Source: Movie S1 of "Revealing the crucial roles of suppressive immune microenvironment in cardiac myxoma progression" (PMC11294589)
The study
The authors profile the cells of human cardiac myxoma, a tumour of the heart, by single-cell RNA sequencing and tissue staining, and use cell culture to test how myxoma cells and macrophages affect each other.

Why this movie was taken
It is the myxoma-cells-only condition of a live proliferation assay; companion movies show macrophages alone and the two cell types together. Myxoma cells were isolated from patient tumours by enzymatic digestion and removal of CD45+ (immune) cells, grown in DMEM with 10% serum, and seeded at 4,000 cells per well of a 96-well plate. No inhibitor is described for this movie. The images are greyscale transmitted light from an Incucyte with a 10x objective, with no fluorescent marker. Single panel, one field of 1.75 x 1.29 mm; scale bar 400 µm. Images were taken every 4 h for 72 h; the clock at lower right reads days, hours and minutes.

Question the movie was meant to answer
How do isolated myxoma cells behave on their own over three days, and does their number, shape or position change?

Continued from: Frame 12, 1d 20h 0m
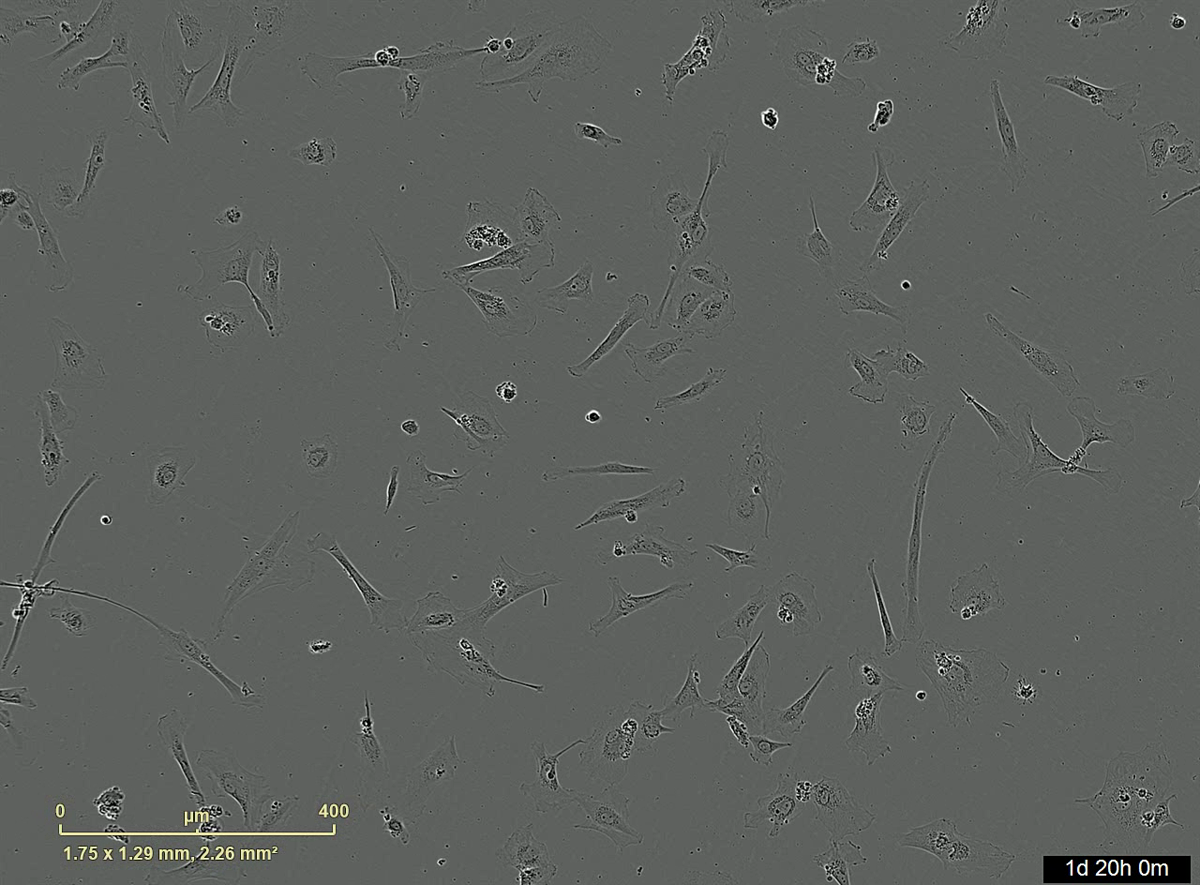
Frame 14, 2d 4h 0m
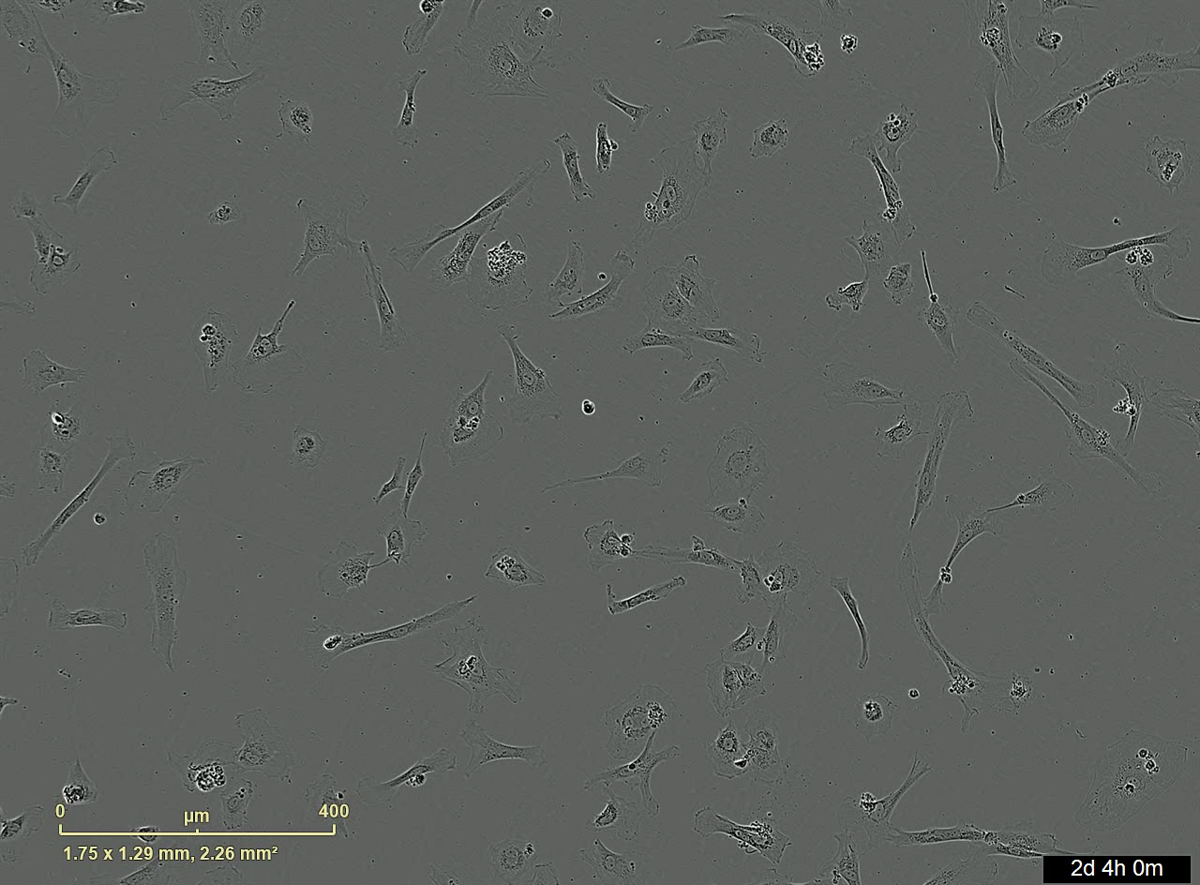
The myxoma cells have now released several of their most stretched adhesions, and the right-of-centre spindle shows recoil from one end. It shortens from about 345 to 265 µm by 2d 0h, then to about 215 µm. Nearly all the loss comes from its lower tip while the upper end holds, edges forward and broadens. Weakening rear adhesions plus myosin contraction, with renewed protrusion at the front, would explain this. The tethered cells at the left edge have also lost their spans and the junction by 2d 0h; a broad cell near the former leading body may be one of them after tail release.

Two migrating cells reach collapsed ones. Left of centre, a spindle's front arrives at the compact body left by the stellate cell, unmoved since 1d 12h; it now lies on the spindle, displaced about 25 µm. At right, the broad front of a clump-bearing cell reaches the stationary spiny body. Adhesion or early engulfment are both possible.

A rounded body near the centre flattens into a small granular cell, then rounds again in place without visible daughters, suggesting poor adhesion or stress rather than division. Cell number shows no clear rise.

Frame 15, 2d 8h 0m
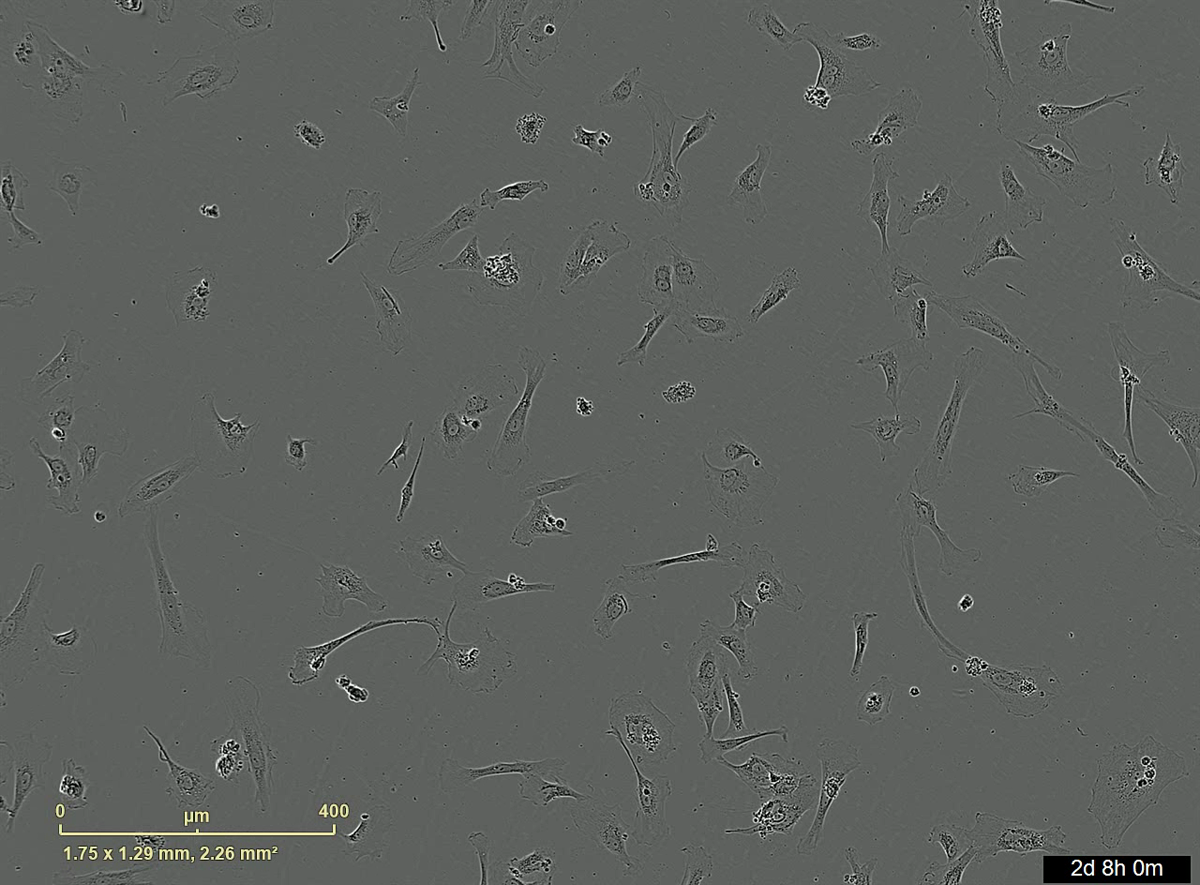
The myxoma cells have moved from recoil to net displacement, seen best in the right-of-centre spindle. It travels about 60 µm upward at a nearly constant length of 210–230 µm, its lower end following its upper end and its nucleus moving up with it. Front protrusion and rear release now probably balance, and the formerly narrow rear has broadened.

At upper right, the long spans have given way to shorter, broad, separate cells, consistent with adhesion release and respreading. Just below, a diagonal spindle now shows two granular swellings end to end along much the same span. The upper swelling has no clear nucleus, so one stretched cell is as likely as division or a joining neighbour.

Refractile bodies meet different fates. At right, the spiny body now sits on the broad clump-bearing cell beside its nucleus, while a neighbouring cell has left its clump lying free, probably shed. Below centre on the left, the elongated cell that met the compact body still carries a refractile body at its front while arching to a stellate neighbour. Near the centre, a spread cell may have rounded into a knobbly body, perhaps from stress or death. Number shows no clear rise.

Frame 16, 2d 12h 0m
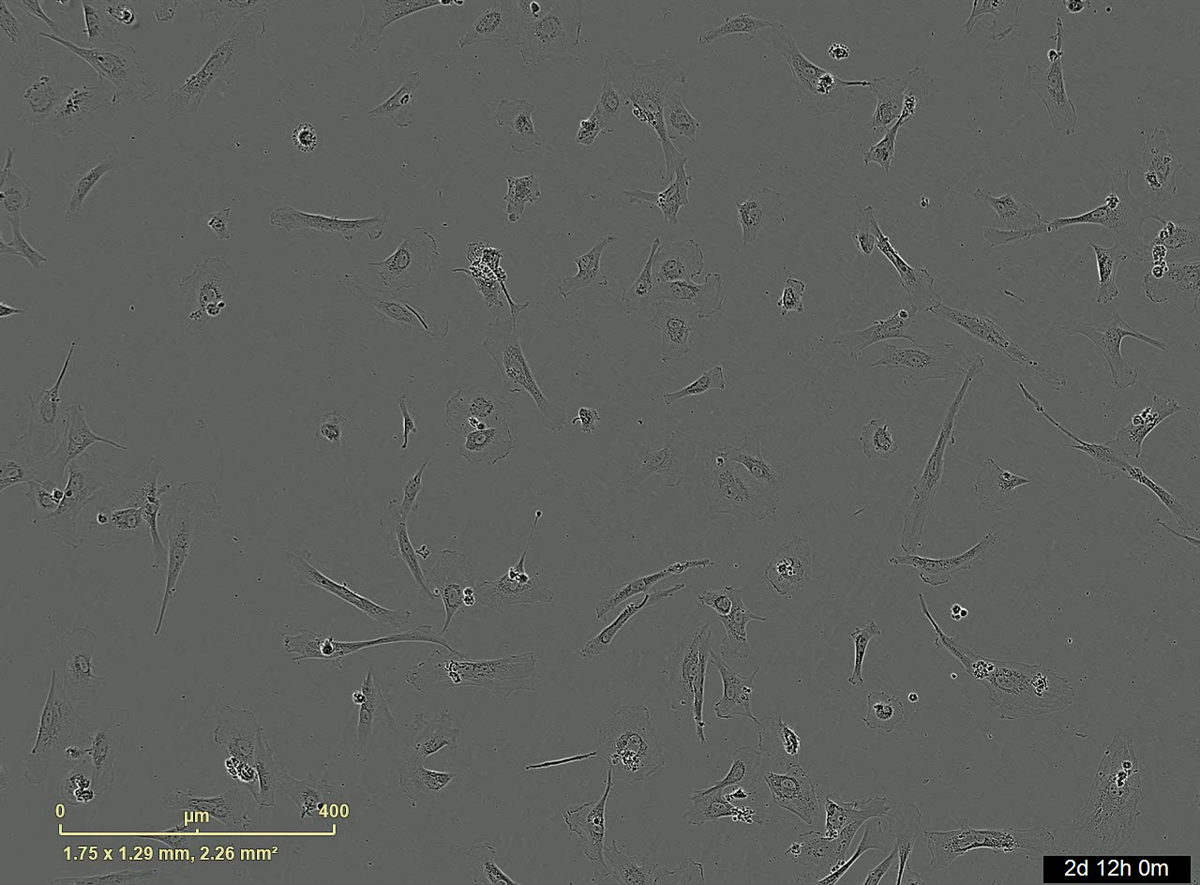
The myxoma cells can shift their leading end, as the right-of-centre spindle now shows. Its upper end, which had been leading, narrows and holds place, while its lower end extends about 80 µm downward and broadens, and its nucleus moves back some 50 µm. The cell stretches from about 225 to 310 µm, so Rac-driven actin protrusion has probably strengthened at the former rear before the old front could let go.

Just below, the long strand running into the clump-bearing cell loses roughly 90–140 µm from its free end and becomes a short tapered tail, which fits tail release and contraction. The spiny body on this cell, fixed for over a day until it was reached, has now moved nearly 40 µm with it, so it is firmly attached or taken up. The clump shed nearby stays put.

The strand at right with two swellings persists and trails a thin tail, which does not settle one cell versus two. A spread spindle replaces the knobbly body near the centre, so it probably respread. Left of centre, the cell carrying the large gathered mass appears to have contracted into a jagged body, perhaps from stress. Number shows no clear rise.

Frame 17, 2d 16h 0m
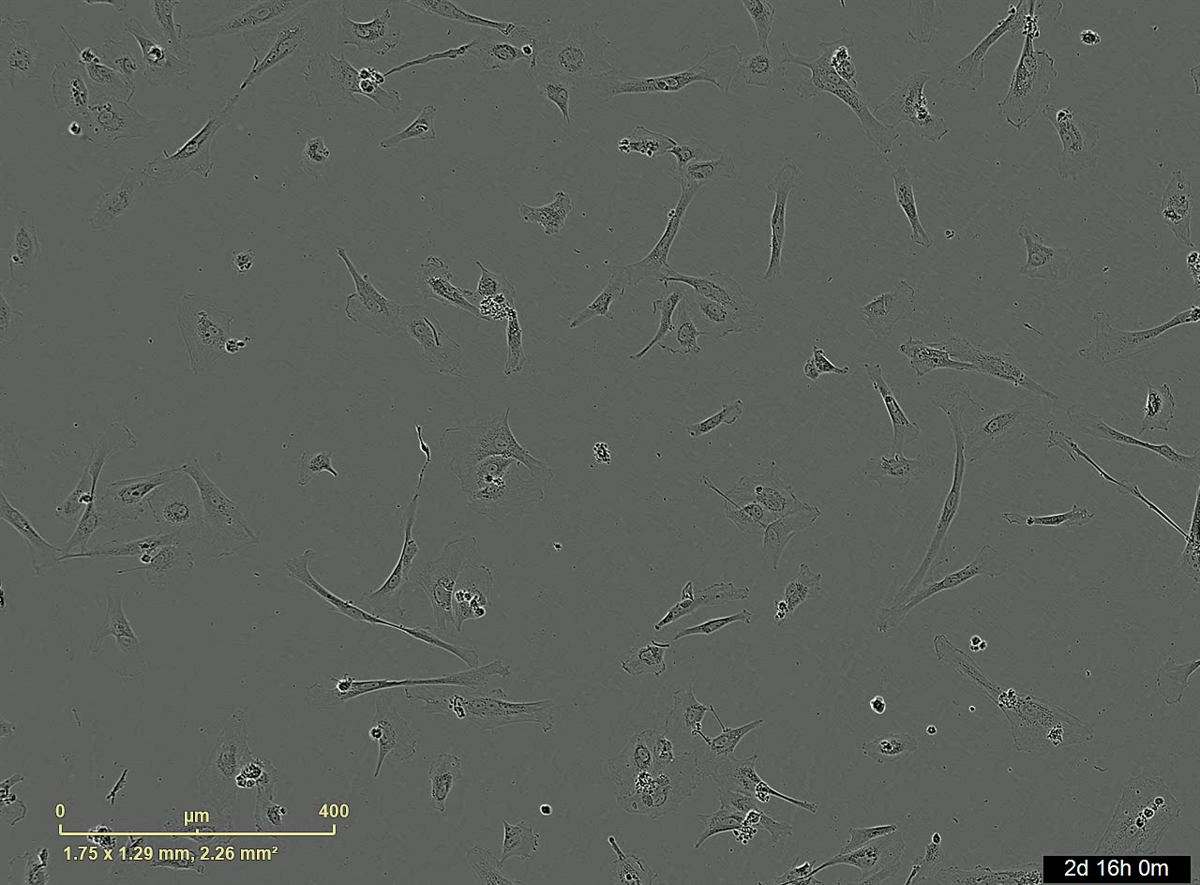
The myxoma cells are stretching again, while one small cell rounds up. Measured against fixed debris, because the field itself has shifted, the right-of-centre spindle extends its lower end by roughly 70 µm and reaches about 350 µm. Its nucleus barely moves, and its upper tip swings sideways and opens into a thin fan. Both ends are therefore probably protruding at once, two competing fronts pulling on a body that holds still.

Farther right, the strand with two swellings has thinned to a taut thread whose free tip has hardly moved, probably because cell material moved toward the edge while that adhesion held. The clump-bearing cell's pointed tail has become a broad, blunt arm, and its clumps stay nearly fixed.

To its left, a small spindle is replaced by a bright rounded body within its former span, beside a granular spread cell that stays put. The rounding could be mitosis, detachment or early death. No daughters are identifiable, and number shows no clear rise.

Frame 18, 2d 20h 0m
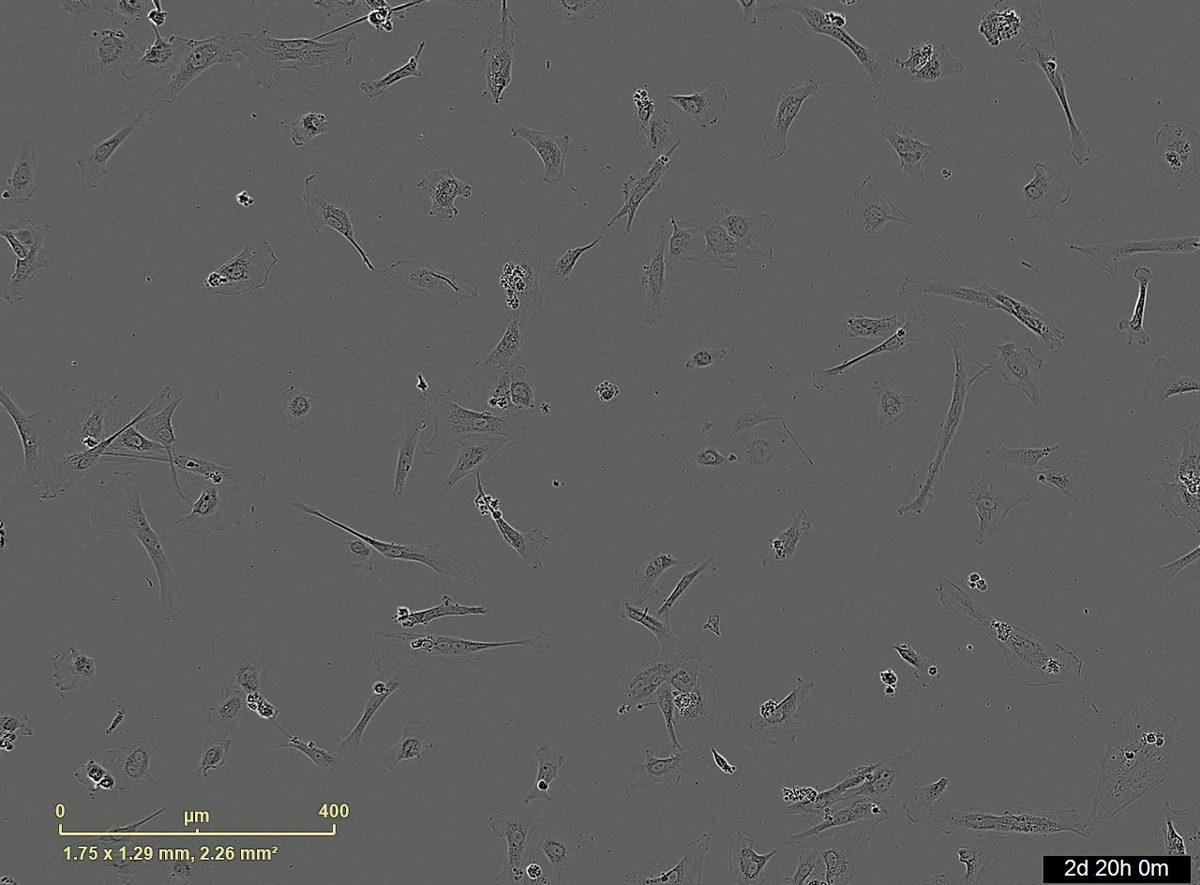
The myxoma cells shift again from stretch to release, judged against fixed debris because the field has moved. The right-of-centre spindle shortens from about 350 to 290 µm: its lower end withdraws roughly 75 µm while its upper end edges forward, so of the two competing fronts the lower probably lost its grip. The taut thread at right is gone, leaving granular cell material at the edge, as expected if its tip adhesion failed.

Left of centre, an upright spindle has shortened and moved toward its beaded end, now apparently separated from the refractile body there, which stays put. A neighbouring long cell narrows at its upper end and fans out at its lower. Below, a cell contracts by about half and carries its clump some 80 µm, supporting firm attachment or uptake.

The rounded body has left its spot, and a small spindle of similar size now lies about 60 µm away, so that cell has probably respread rather than divided. The bright two-lobed body beside it occupies the place of the granular neighbour, which has probably rounded and blebbed in its turn. Number shows no clear rise.

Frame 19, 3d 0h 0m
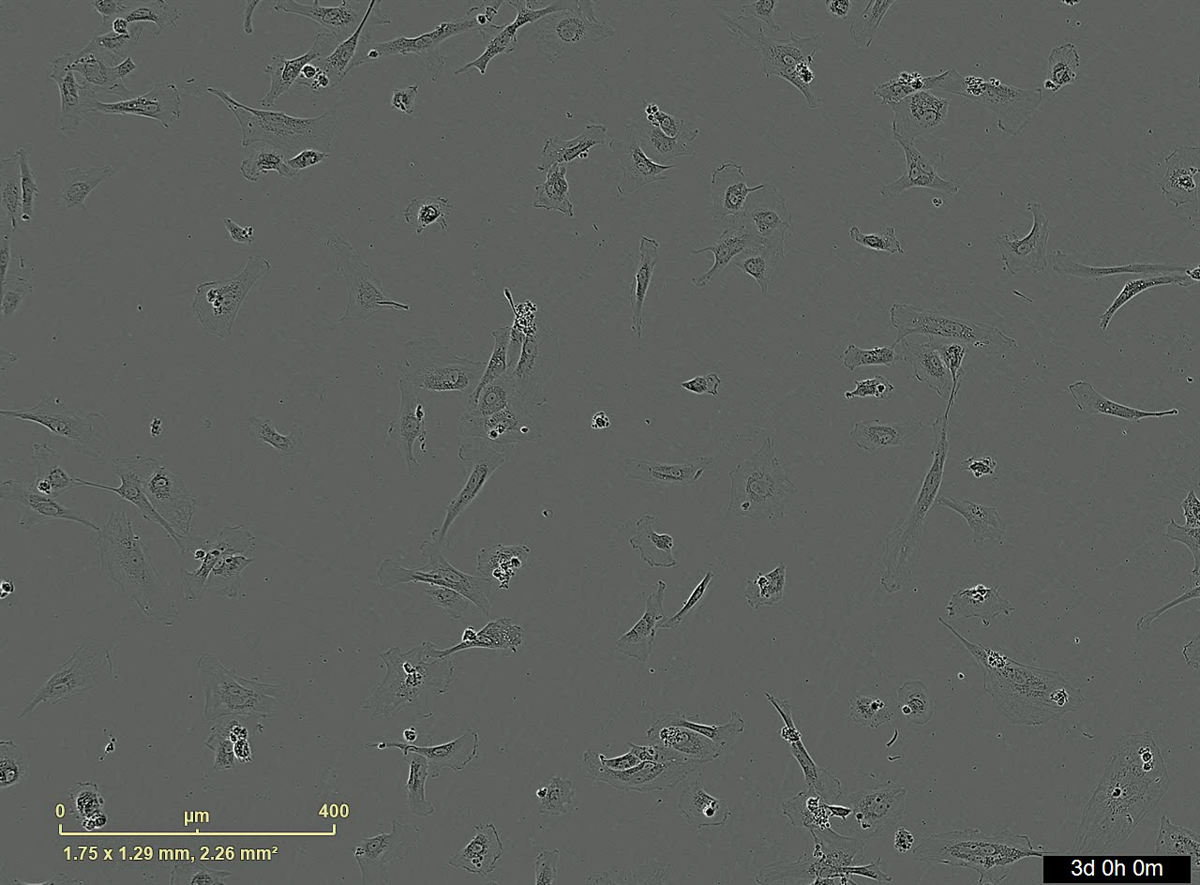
The myxoma cells end the three days still cycling between stretch and release. Judged against fixed debris, the long spindle left of centre loses about 140 µm of tail while its front nearly holds, and it spreads into a shorter, broader cell. Below it, a long cell apparently withdraws its slender arm and becomes stellate around a clump that barely moves. A beaded neighbour draws its clump in about 70 µm onto its compact body, supporting attachment or uptake. Failed adhesions, contraction and respreading would explain all three.

The right-of-centre spindle extends its broad lower end about 70 µm while its upper part thins into a tail, so the lower front now probably dominates again. Near it, a spread cell now carries a clump where the one shed at 2d 8h had lain free, so a dropped clump can probably be picked up again.

The earlier small spindle and two-lobed body are replaced by two small spread cells. Two cells stood there before the rounding and two stand there now, so rounding here was probably reversible, without division. The culture remains sparse, without a sheet: about 125 cells in the field against about 130 at 0 h, within counting error. Shape and position changed far more than number; unseen divisions offset by loss cannot be excluded.

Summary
Isolated human myxoma cells behave as solitary, mesenchymal-like migrating cells. At 0 h they are already attached, sparse and varied in shape. By 4–12 h many are elongated and moving, with fan-shaped fronts and thin tails. From then to 72 h they cycle between protrusion, stretching, rear release, recoil and respreading. Actin-driven fronts, substrate adhesions and myosin contraction probably drive this cycle, although no molecule is labelled.

The timing differs from cell to cell. One spindle spans about 350 µm at 1d 0h and has lost that span by 1d 4h. Another reaches about 345 µm at 1d 20h, recoils to about 215 µm by 2d 4h, moves upward by 2d 8h, then extends its former rear from 2d 12h. After a partial recoil at 2d 20h, that lower end dominates again at 3d 0h.

Contacts form and dissolve without making a sheet. A few cells barely move, and at least two collapse into refractile bodies by 1d 12h, probably dying. Other cells later reach both bodies and carry them. Rounding is seen, but where it can be followed the cells respread in equal number; no division is identified.

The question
The movie answers this partly. Shape and position change clearly: 0d 0h against 1d 0h shows the rearrangement and elongation, and 1d 20h, 2d 12h and 3d 0h show that it continues. Number shows no clear rise: about 130 attached cells by eye at 0d 0h and about 125 at 3d 0h, within counting error. Without strong net growth, these cells are mainly motile here. Proliferation itself is unresolved, because 4 h sampling can miss mitosis, cells cross the field edges, and divisions could be offset by loss. One field cannot represent the well, and this movie alone cannot show what macrophages change. In the companion movies, macrophages alone stay mostly small and rounded, while long spindles persist in co-culture without a sheet.

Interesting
First, a single spindle alternates its leading end between 2d 4h and 3d 0h, and its nucleus moves up and then back by 2d 12h. Competing fronts with slow adhesion release could explain this. I am confident of the shape changes, less so of the mechanism. Imaging every 5–10 min with actin and paxillin reporters, with or without ROCK inhibition, would test it.

Second, migrating cells pick up collapsed neighbours. A stellate cell shrinks to a compact body by 1d 12h, stays fixed until 2d 0h, and lies on a passing spindle by 2d 4h; that spindle then carries a refractile body. A granular cell immobile since 0 h becomes a spiny body, is covered at 2d 4h and travels with its coverer by 2d 12h. Clumps also gather into larger masses, and one is apparently shed and later carried again. Fibroblasts are known to engulf apoptotic cells (PMC5712531), so myxoma cells may too, but surface sticking would look similar. Confidence in carriage is high, in engulfment low to moderate. The carriers are far larger than most cells in the macrophage-only movie. Free specks also become fewer, but many vanish without any cell touching them, so that decline is not evidence of clearance. pH-sensitive labelled debris, confocal imaging and cytochalasin D would separate engulfment from sticking, with CD45/CD68 staining to exclude residual macrophages.

Third, a very broad, granular cell, probably the same one, stays at lower right from 1d 8h to 3d 0h, shifting only about 50 µm while neighbours move. It could be senescent, polyploid, stressed or a stromal contaminant. Confidence in its identity is low. Tracking followed by senescence-associated β-galactosidase, DNA-content, EdU and lineage-marker staining would distinguish these.

